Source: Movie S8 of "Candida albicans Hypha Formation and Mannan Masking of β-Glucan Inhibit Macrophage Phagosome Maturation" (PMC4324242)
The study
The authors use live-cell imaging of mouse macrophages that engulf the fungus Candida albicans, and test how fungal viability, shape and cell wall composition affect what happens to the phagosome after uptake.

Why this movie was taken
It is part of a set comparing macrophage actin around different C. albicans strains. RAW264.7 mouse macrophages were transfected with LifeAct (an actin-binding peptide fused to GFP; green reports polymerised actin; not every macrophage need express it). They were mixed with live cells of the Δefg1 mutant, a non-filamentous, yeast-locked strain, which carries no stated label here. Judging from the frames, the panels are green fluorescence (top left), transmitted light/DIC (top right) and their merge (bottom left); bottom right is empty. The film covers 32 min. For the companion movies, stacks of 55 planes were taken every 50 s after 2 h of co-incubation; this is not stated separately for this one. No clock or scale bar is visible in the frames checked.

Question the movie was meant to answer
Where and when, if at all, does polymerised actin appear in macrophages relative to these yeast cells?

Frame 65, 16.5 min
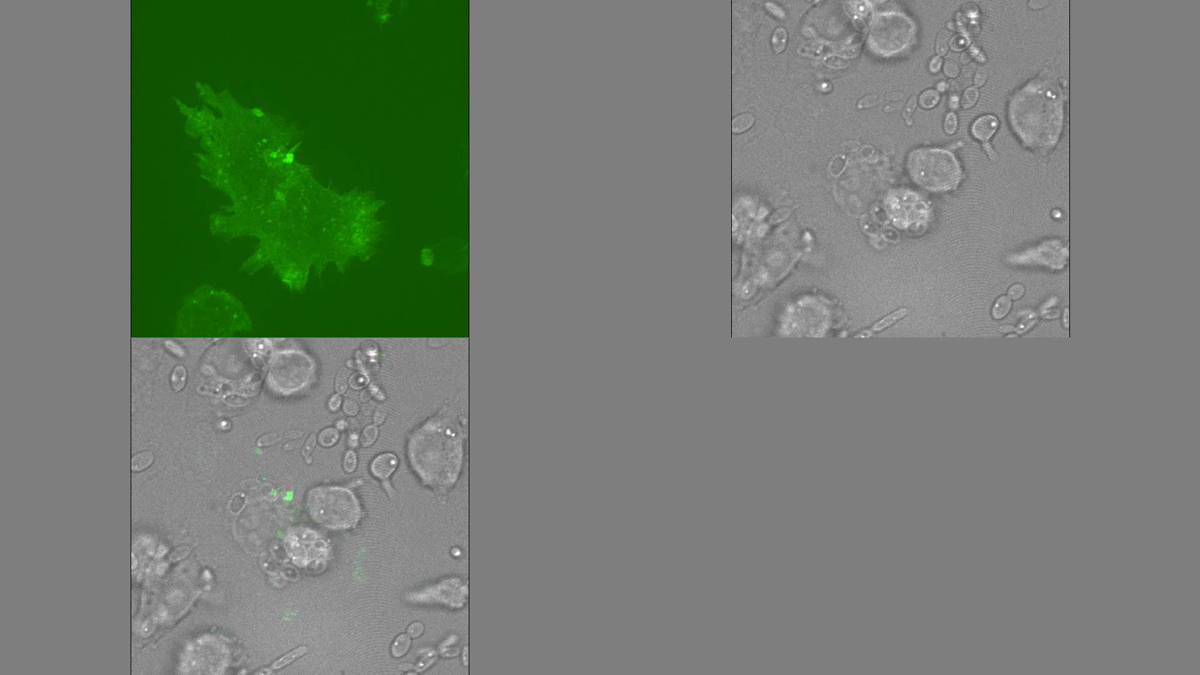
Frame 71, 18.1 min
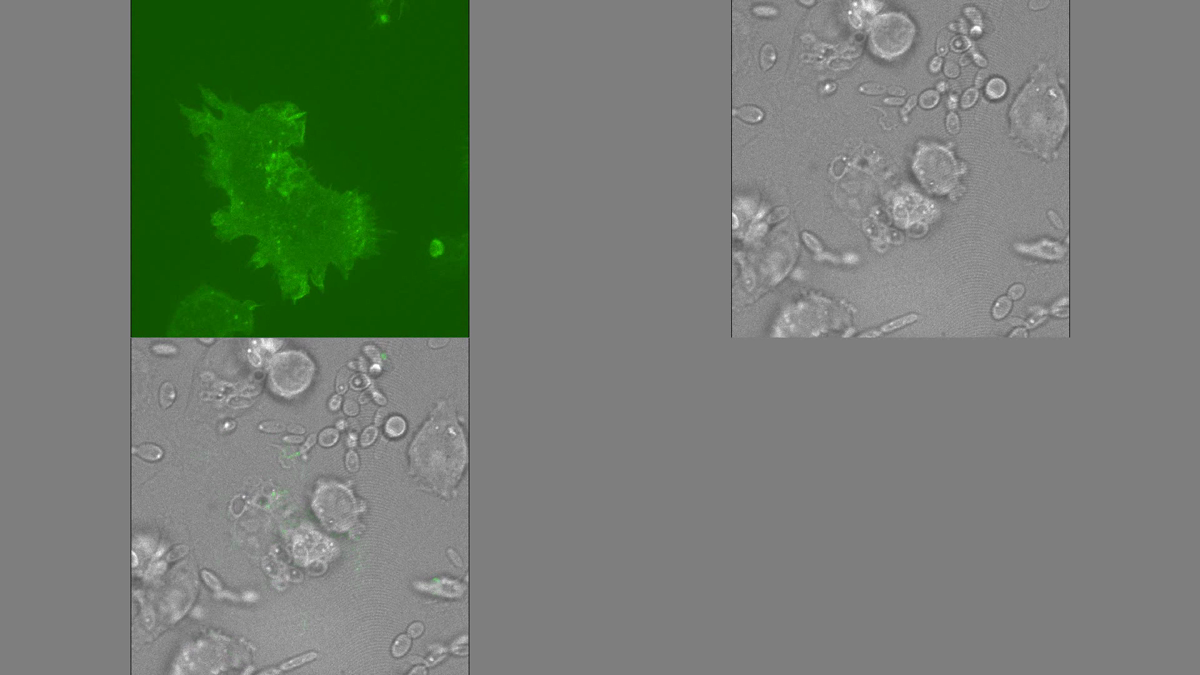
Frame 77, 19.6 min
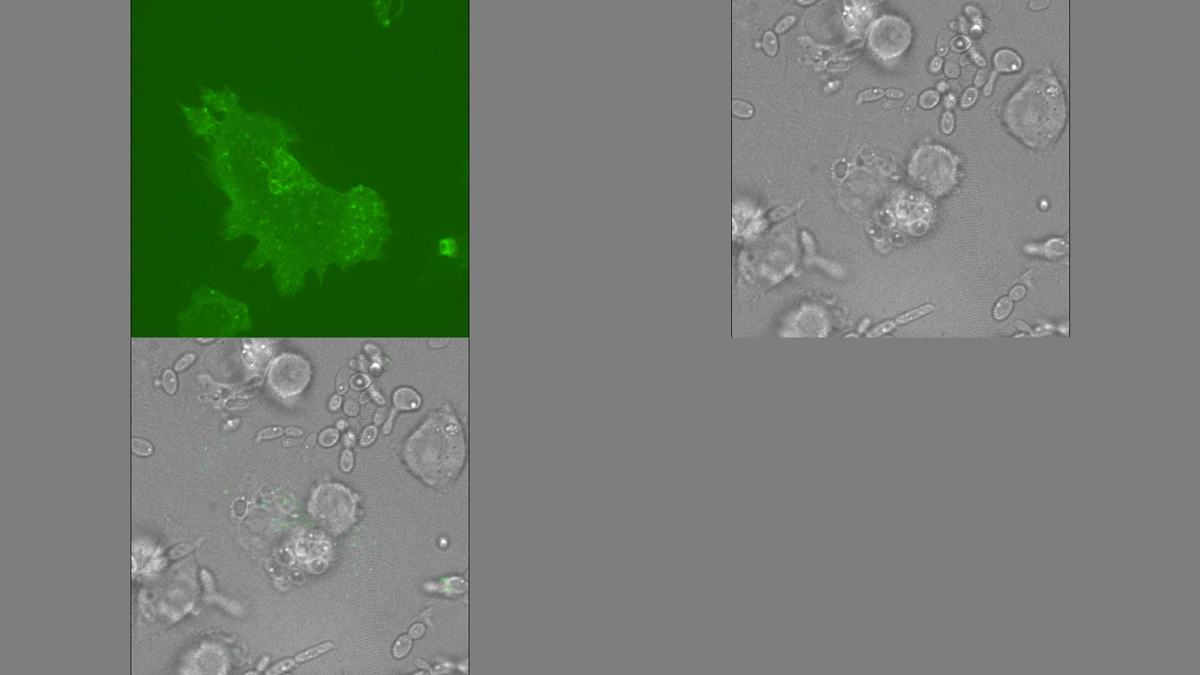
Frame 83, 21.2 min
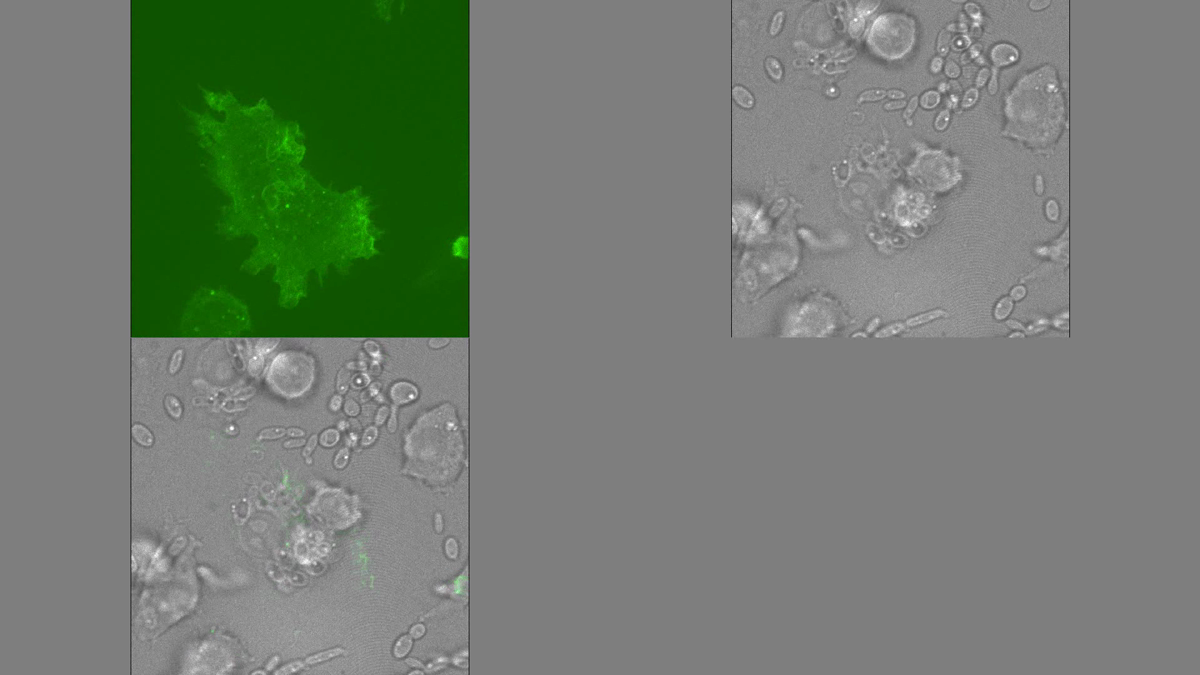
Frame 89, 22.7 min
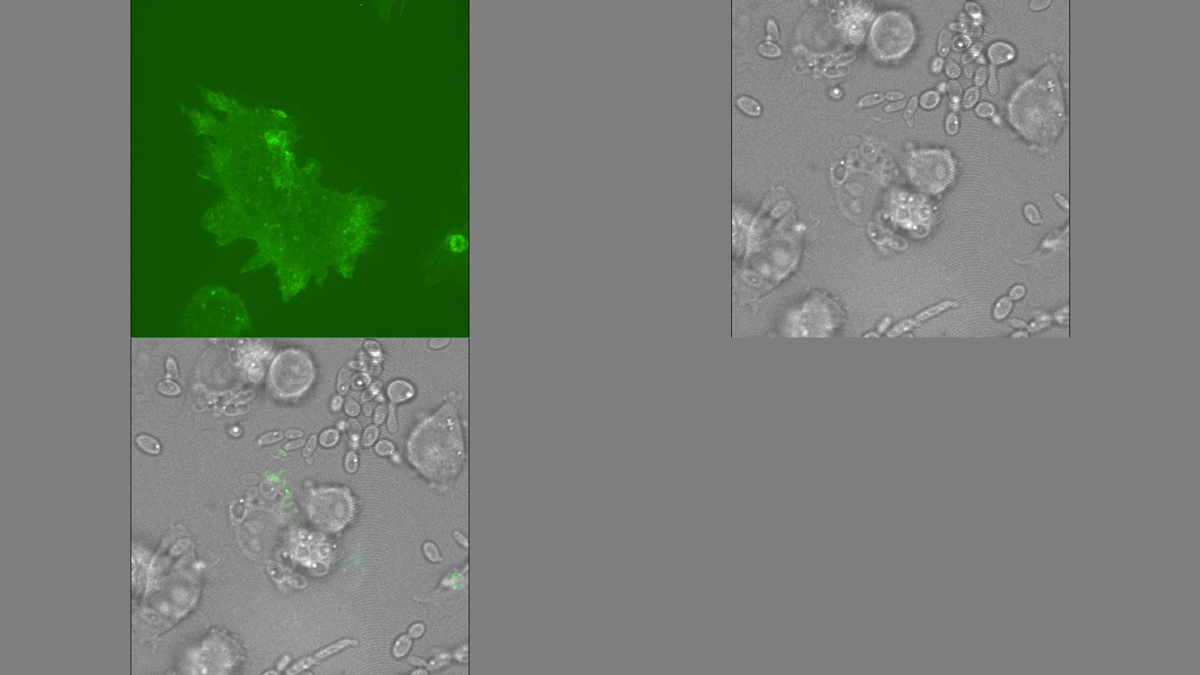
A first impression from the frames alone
One macrophage stalls at one neck and crosses another within about a minute; approach from mother or bud may decide. Seen: the first cup covers the mother and holds at or near the neck for about 8 min. The second starts at the bud (24.8 min), is at the neck by 25.3-25.8 min and is on the mother by 26.3 min. Because the cell is the same, expression level and cell type cannot explain the difference. Inference: going from mother to bud, the rim must shrink into a neck and widen again after already spending membrane. Starting from the bud, it meets the neck early. Prior experience, bud size, tilt or wall exposure at the bud scar could also explain it. There is one case of each.

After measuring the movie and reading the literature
Macrophage grips one budding yeast's waist, passes another's
One macrophage held a strong ring of actin at the narrow neck of one budding yeast for at least four minutes before finishing it, yet passed the neck of a second in about a minute; which end it met first does not settle the matter, because a neighbouring macrophage that also began at the mother end did not pause.

First, what could not be tested: three budded uptakes, in two macrophages, cannot identify why one stalled, and the one available test of approach end went against the proposed cause.

A dim LifeAct macrophage at the right edge of Movie S8 takes two budded yeast in turn. The description stands. The first pair faces it mother-first (frames 41-49). Actin appears near the neck at frame 59; from 69 to 85 the band stays 13-18 pixels behind the bud tip while band and prey move ~26 pixels inward. The band brightens about threefold. The daughter is then covered in 1-1.5 min. The firm hold is at least 4 min, at most ~7.7, on a 32-min clock whose pictures are each repeated once. Early on, the band lay nearer the tip: advance and retreat, or tilt of a blurred bud.

The second pair is met at the bud. Actin covers the bud at frame 97, is past the neck by 99-101 and reaches the mother's far end by 107. Cytoplasmic signal and continuity make one cell very likely, though the image edge cuts it.

The first reader did not use a third case. At frames 11-23 the bright macrophage engulfs a budded yeast from the mother end; its front passes the neck within about a minute. So holds occurred in 1 of 2 mother-first and 0 of 1 bud-first uptakes. Mother-first is not sufficient; a weak bias is not excluded. Against too clean a contrast, the brightest actin in that third case lay near the neck for three images, partly clipped.

Spreading state is a strong confounder: the dim cell's visible area was ~1,400-1,700 pixels when the hold began and ~3,500-4,400 during the second uptake. But the cell was moving into view, and it was already enlarging while still holding the first prey. This is untested.

The source paper reports only actin at the site of engulfment for this strain and none on internal phagosomes; Figs 5 and 6 show other strains. Arrest at a neck is known: Clarke and colleagues filmed Dictyostelium retreating to a yeast's neck, gathering actin for ~4 min and then finishing, while another budded yeast was covered continuously. Lewis and colleagues found orientation effects for hyphal Candida and slow Δefg1 uptake. Four other movies could not test repetition. What remains new is a single mammalian case, so I score it low.

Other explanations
1. End approached decides (first reader). For: A against B in one cell. Against: C was mother-first without a hold, so mother-first is not sufficient; C is another cell, so a weak bias is not excluded. ~10%.
2. Spreading state of the macrophage. For: visible area of the dim cell was ~1,410-1,690 px at frames 55-67 and ~3,530-4,430 at 95-103, and DIC texture fell from ~19-20 to ~10-11, matching a rounded then flat cell; C's cell was spread by eye. Against: the cell is cut by the image edge and moves into view, so area is biased; it was already enlarging (2,020-2,280 px at 75-87) while A was still held; state, time and prey are confounded. ~25%, compatible with the best explanation.
3. Size left to cover. Against as sole cause: ~25 px daughter remained for A, a wider ~24 px mother for B. ~10%.
4. Earlier uptake primed the cell. A came before B; not excluded. C was quick with no earlier neck encounter on film, but earlier history is unknown. ~10%.
5. Wall exposure at neck or scars. Not measured. ~10%.
6. Artefact. Duplicates removed; GFP is probably a stack projection over one DIC plane (stated for Fig. 5 only), giving an estimated 3-5 px neck error. A contrast of >=4 min with <=1 min survives this. ~5%.
Rivals 2-5 overlap with the best explanation; the figures need not sum to 1.

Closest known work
Nearest: PMC3022777 (Clarke 2010, opened). Same: budded yeast, live F-actin label, strong neck actin, ~4 min arrest then completion, and another budded yeast taken continuously. Differs: Dictyostelium with arrested S. cerevisiae; no mother- versus bud-first scoring in the passages read. Left as new: one case in a mammalian macrophage with C. albicans.
PMC3305454 (Lewis 2012, opened). Related group work; J774 cells take 21.9 min on average for Δefg1, and hyphal cells go in at 8.0 min yeast-end first against 9.8 min hyphal-end first. Differs: no actin or neck pause. Its slow Δefg1 uptake means an ~11 min uptake of prey A is not unusual overall.
PMC5897098 (Maxson 2018, passages opened). Thick actin cuff around partly engulfed Candida hyphae in RAW-Dectin1 cells; not a transient bud-neck hold.
Not opened, abstracts only: PMC3694848, PMC10214445.

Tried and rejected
Automatic bud-tip tracing failed at frames 59-61 and its bright-edge version at 79-87; the dark-edge tip was used for 81-85. Brightness of A, B and C was not compared because C is clipped and A is cut by the edge. Size left to cover was rejected as sole cause. A DIC survey of S8 shows yeast pairs beside non-labelled cells, including one projecting from a lower-left macrophage over frames ~57-97; it was not scored because without actin or clear focus neither the neck position of the cup nor the end first met can be read. The actin disc on the bright cell at frame 57 was not scored: no budded prey is visible there. S1 was too coarsely surveyed to give a pause statistic.

